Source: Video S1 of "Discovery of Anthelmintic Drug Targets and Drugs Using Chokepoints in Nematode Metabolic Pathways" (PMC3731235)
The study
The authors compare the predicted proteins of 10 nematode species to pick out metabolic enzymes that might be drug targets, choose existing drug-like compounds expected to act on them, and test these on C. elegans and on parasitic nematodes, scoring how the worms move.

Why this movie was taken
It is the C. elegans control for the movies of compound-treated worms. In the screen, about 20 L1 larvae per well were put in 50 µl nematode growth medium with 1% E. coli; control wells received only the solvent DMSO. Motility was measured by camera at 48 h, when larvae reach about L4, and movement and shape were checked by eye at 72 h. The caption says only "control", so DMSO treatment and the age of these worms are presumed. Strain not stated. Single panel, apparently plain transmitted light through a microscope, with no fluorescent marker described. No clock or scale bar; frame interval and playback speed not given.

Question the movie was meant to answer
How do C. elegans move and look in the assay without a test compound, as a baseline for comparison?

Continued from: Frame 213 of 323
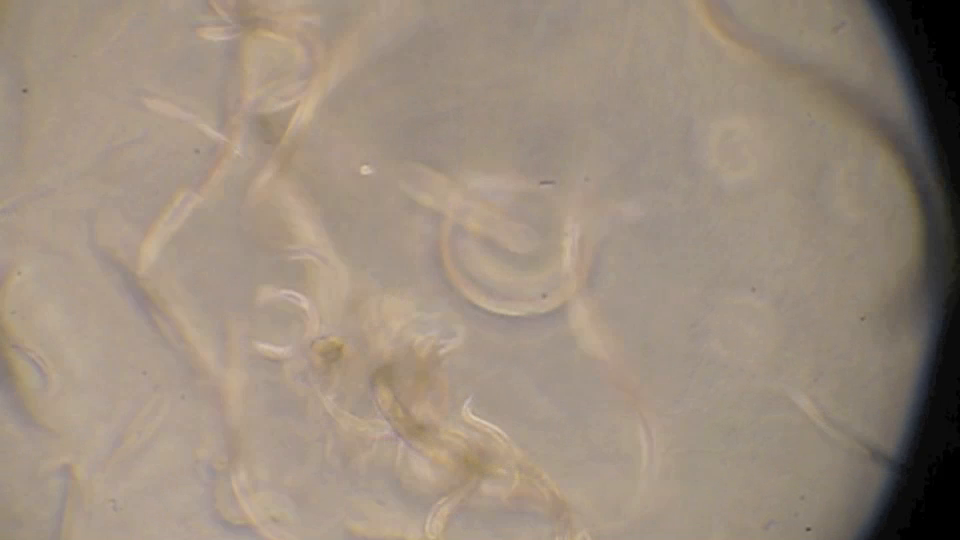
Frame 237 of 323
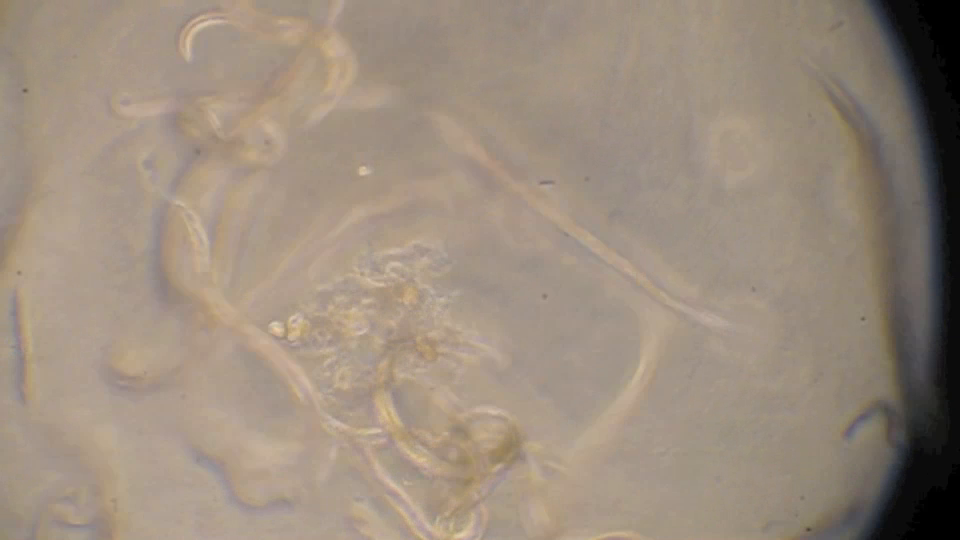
The coiled worm's loop reopens, so its tight closure was neither permanent compression nor locked contraction. It stays narrow for about 12 frames, then within about four becomes a broad ring and later an arc, as the clump around it spreads. Relief of squeezing and its own muscle relaxation could both contribute.

Beyond the clump, one large worm unfolds its deep U through a shallow S, then looks almost straight for at least eight frames while the worm crossing it keeps bending. This need not be a pause: the sharply focused stretch moves from its near part toward its far end, as it would if the bends now ran toward and away from the viewer. In other work, swimming C. elegans slowly rotate the plane in which they bend (PMC6040744). A short worm beside the upper worms turns from a trough to an arch in about four frames, so small animals remain brisk.

As the clump turns or comes into focus, its dark knob gives way to a few smooth bright ovals. They look more egg-like than the earlier candidates, which would favour gravid adults and progeny, but no embryo is resolved.

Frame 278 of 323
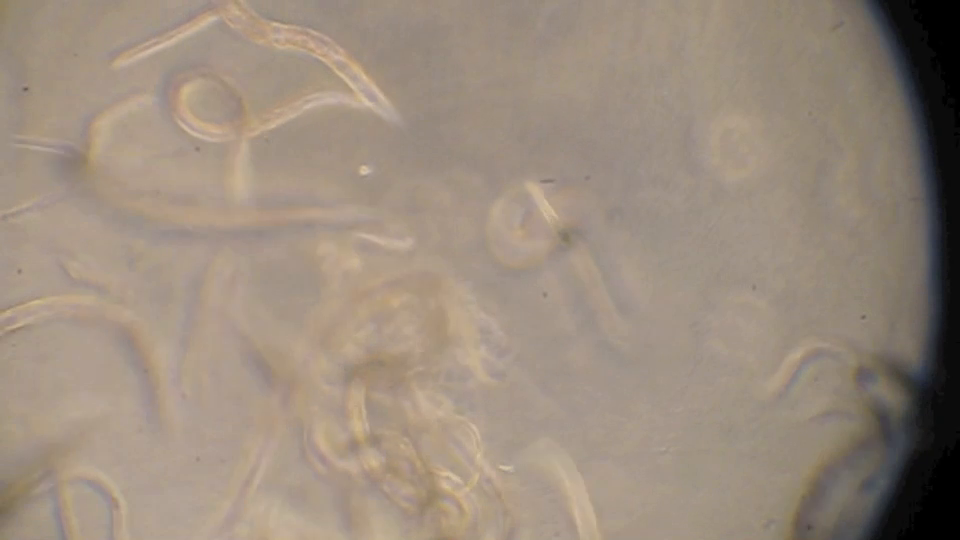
The straight-looking worm beyond the clump is probably beating in depth. Its outline stays nearly straight, but its ends blur and its visible length shrinks around frames 242, 252 and 270, then recovers after each of the first two, at intervals of about 10 and 17 frames that match swimming cycles seen in the plane. A flat view would wrongly score it as still. A ring later lies over its near end, either its own curled end or another worm.

One upper worm rolls its free end into a ring, starting almost straight, closing the loop within about ten frames and holding it for about ten more. This requires muscles along one side to stay shortened while the opposite side relaxes, a sustained curl and not a quick swimming reversal. Beside it, a granule-filled worm with a pointed end changes little for about 27 frames while its neighbours reshape, so it is probably resting between bouts. I can no longer tell which of these is the second long worm.

The bright ovals keep their smooth outline and pairing until the clump tilts out of focus as large worms sweep past. Unlike the oval that unfolded into a larva, they never bend, which favours eggs, though no embryo is resolved. Short worms keep bending and moving.

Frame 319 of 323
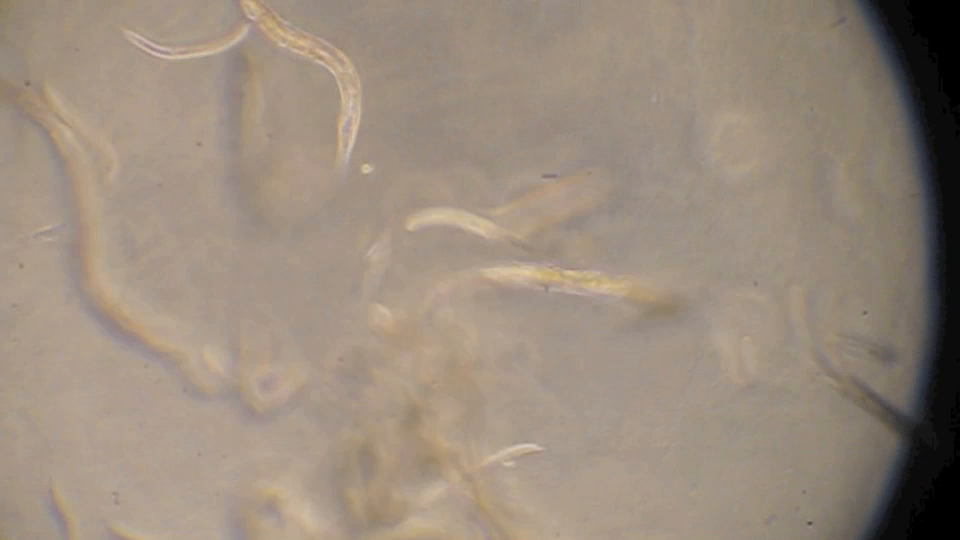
A large worm reaching out of the clump swims vigorously, its dorsal and ventral muscles taking turns: it arches over the clump and flips into a deep trough three times in about 26 frames, then lies nearly straight by the end. Successive troughs come about ten frames apart, a regular cycle close to the earlier 11-frame estimate, so a worm with its base in the clump can still swim at full pace, though overlapping bodies make its identity uncertain in places.

The upper worm's ring opens into an almost straight body within about seven frames, so its slow curl was again reversible. The granule-filled worm I thought was resting swings its pointed end down toward the clump, then largely holds that curve; it is quiet but able to bend.

The ovals remain compact when the clump's edge sharpens, still favouring eggs without proving them. Short worms fold and reopen nearby. This baseline therefore combines strong swimming, held curls and quiet spells, so a brief stillness in a treated worm would not by itself indicate harm.

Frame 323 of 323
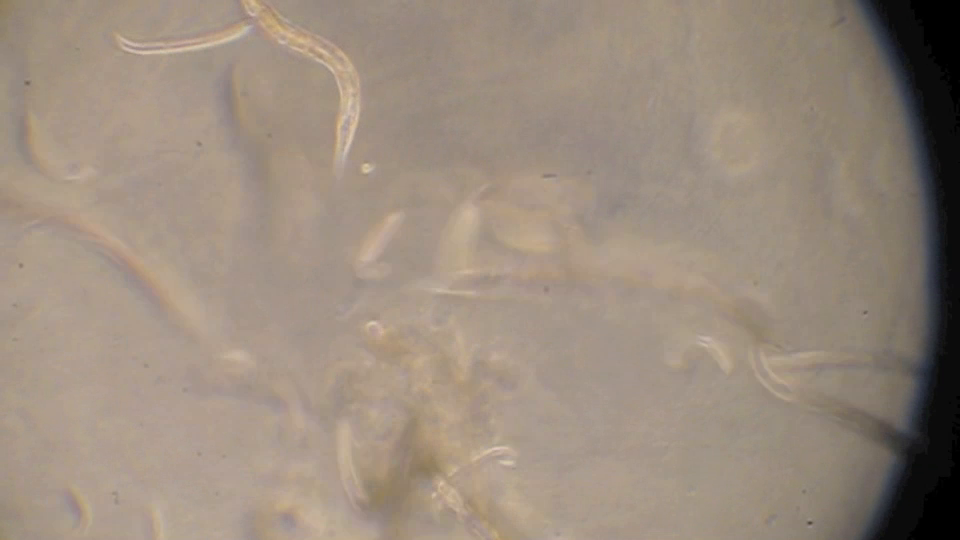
The control worms are still actively bending as the movie ends, and even these four frames show different muscle states side by side. Between the granule-filled worm and the clump, a blunt-ended body deepens from a shallow arch into a hook, then swings upright and blurs. One side has probably shortened quickly, although tilting in depth adds to the change. The large worm by the clump remains nearly straight near it while its far part begins to arch; its sharp region slides toward its tapered end and then fades, so it also moves in depth, and a flat view underestimates its bending.

The large worm farther from the clump opens its S into a shallower diagonal curve, and a slender worm at the clump's edge hooks its tip. The granule-filled worm barely changes, consistent with rest. Whether the small worms are progeny remains unresolved, but they show no obvious loss of mobility.

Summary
C. elegans swims by alternately contracting dorsal and ventral body-wall muscles, with motor neurons exciting one side while inhibiting the other; the pressurised body and elastic cuticle turn this into travelling bends. Large and small worms bent throughout. The freest large worm completed a cycle in roughly 11 frames (90–103), reversed in about five (111–118), then took about 11 frames for one reversal (118–129), so its pace varied. Another large worm, its base in the clump, kept a regular cycle of about ten frames (287–313). The second long worm worked mainly its front until its rear tip moved (129–159), suggesting loose tethering rather than paralysis. The upper worm rolled its presumed head into a ring (159–180), released it (by 187) and lay against the clump for roughly 10 frames (187–213), perhaps browsing. The coiled worm stayed quiet for long periods but opened, tightened and reopened its loop. One worm looked almost straight (227–278), but its visible length shrank and its focus shifted repeatedly, so it was probably beating in depth. Several were still bending at frame 323. Frame intervals are unknown, so cycles can be counted only in frames.

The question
The movie answers partly. Qualitatively, control worms swim with strong, reversible whole-body bends in both directions (frames 90–118 and 278–319), and small worms rebend briskly throughout. Bodies look smooth and intact, and several large worms are filled with granules, consistent with gut and its stores (frames 1 and 323). Normal behaviour here also includes held curls (159–187, 267–278), a mostly quiet coiled worm and a granule-filled worm that barely changed for about 27 frames (251–278), so brief stillness in a treated worm would not by itself show harm; nor would a straight outline, if the worm is bending toward the viewer. In other work wild-type worms in liquid alternate swimming and rest over minutes to hours (PMC7478975). The movie gives no bend rate per second, exact age, confirmed DMSO exposure or drug effect: timing and scale are missing, worms overlap, and no treated worms are shown.

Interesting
1. Short, active worms and smooth ovals accompany the large worms (frames 1, 237–319). The ovals are about one fifth as long as the short worms, which suits eggs and hatchlings, so counts could mix generations. Yet the one large worm seen nearly whole is only about 2.5–3 times as long as the short ones (157), whereas in other work worms grow from about 0.2 mm at hatching to 1 mm as adults (PMC10939432). Moderately likely; small adults, other parents or slow-growing larvae remain possible, and one oval unfolded into a larva (159–180). Test: image embryos and vulvae at higher magnification, and follow single worms from L1.

2. The upper worm curled its presumed head at the clump, then lay along it (159–213). Contact with food may switch swimming to local probing. Low confidence, since pumping is unresolved, although its opposite end tapers like a tail (150–157). Test: film pumping beside bacterial clumps and inert beads, in wild type and dopamine-deficient cat-2 mutants.

3. The clump shifted and turned among beating worms while specks stayed put (68–103). Clumping could physically couple worms, tether some and bias motility scores. Fairly sure it moved, less sure why. Test: compare single and grouped worms, with clumped or dispersed bacteria, using timed tracking.

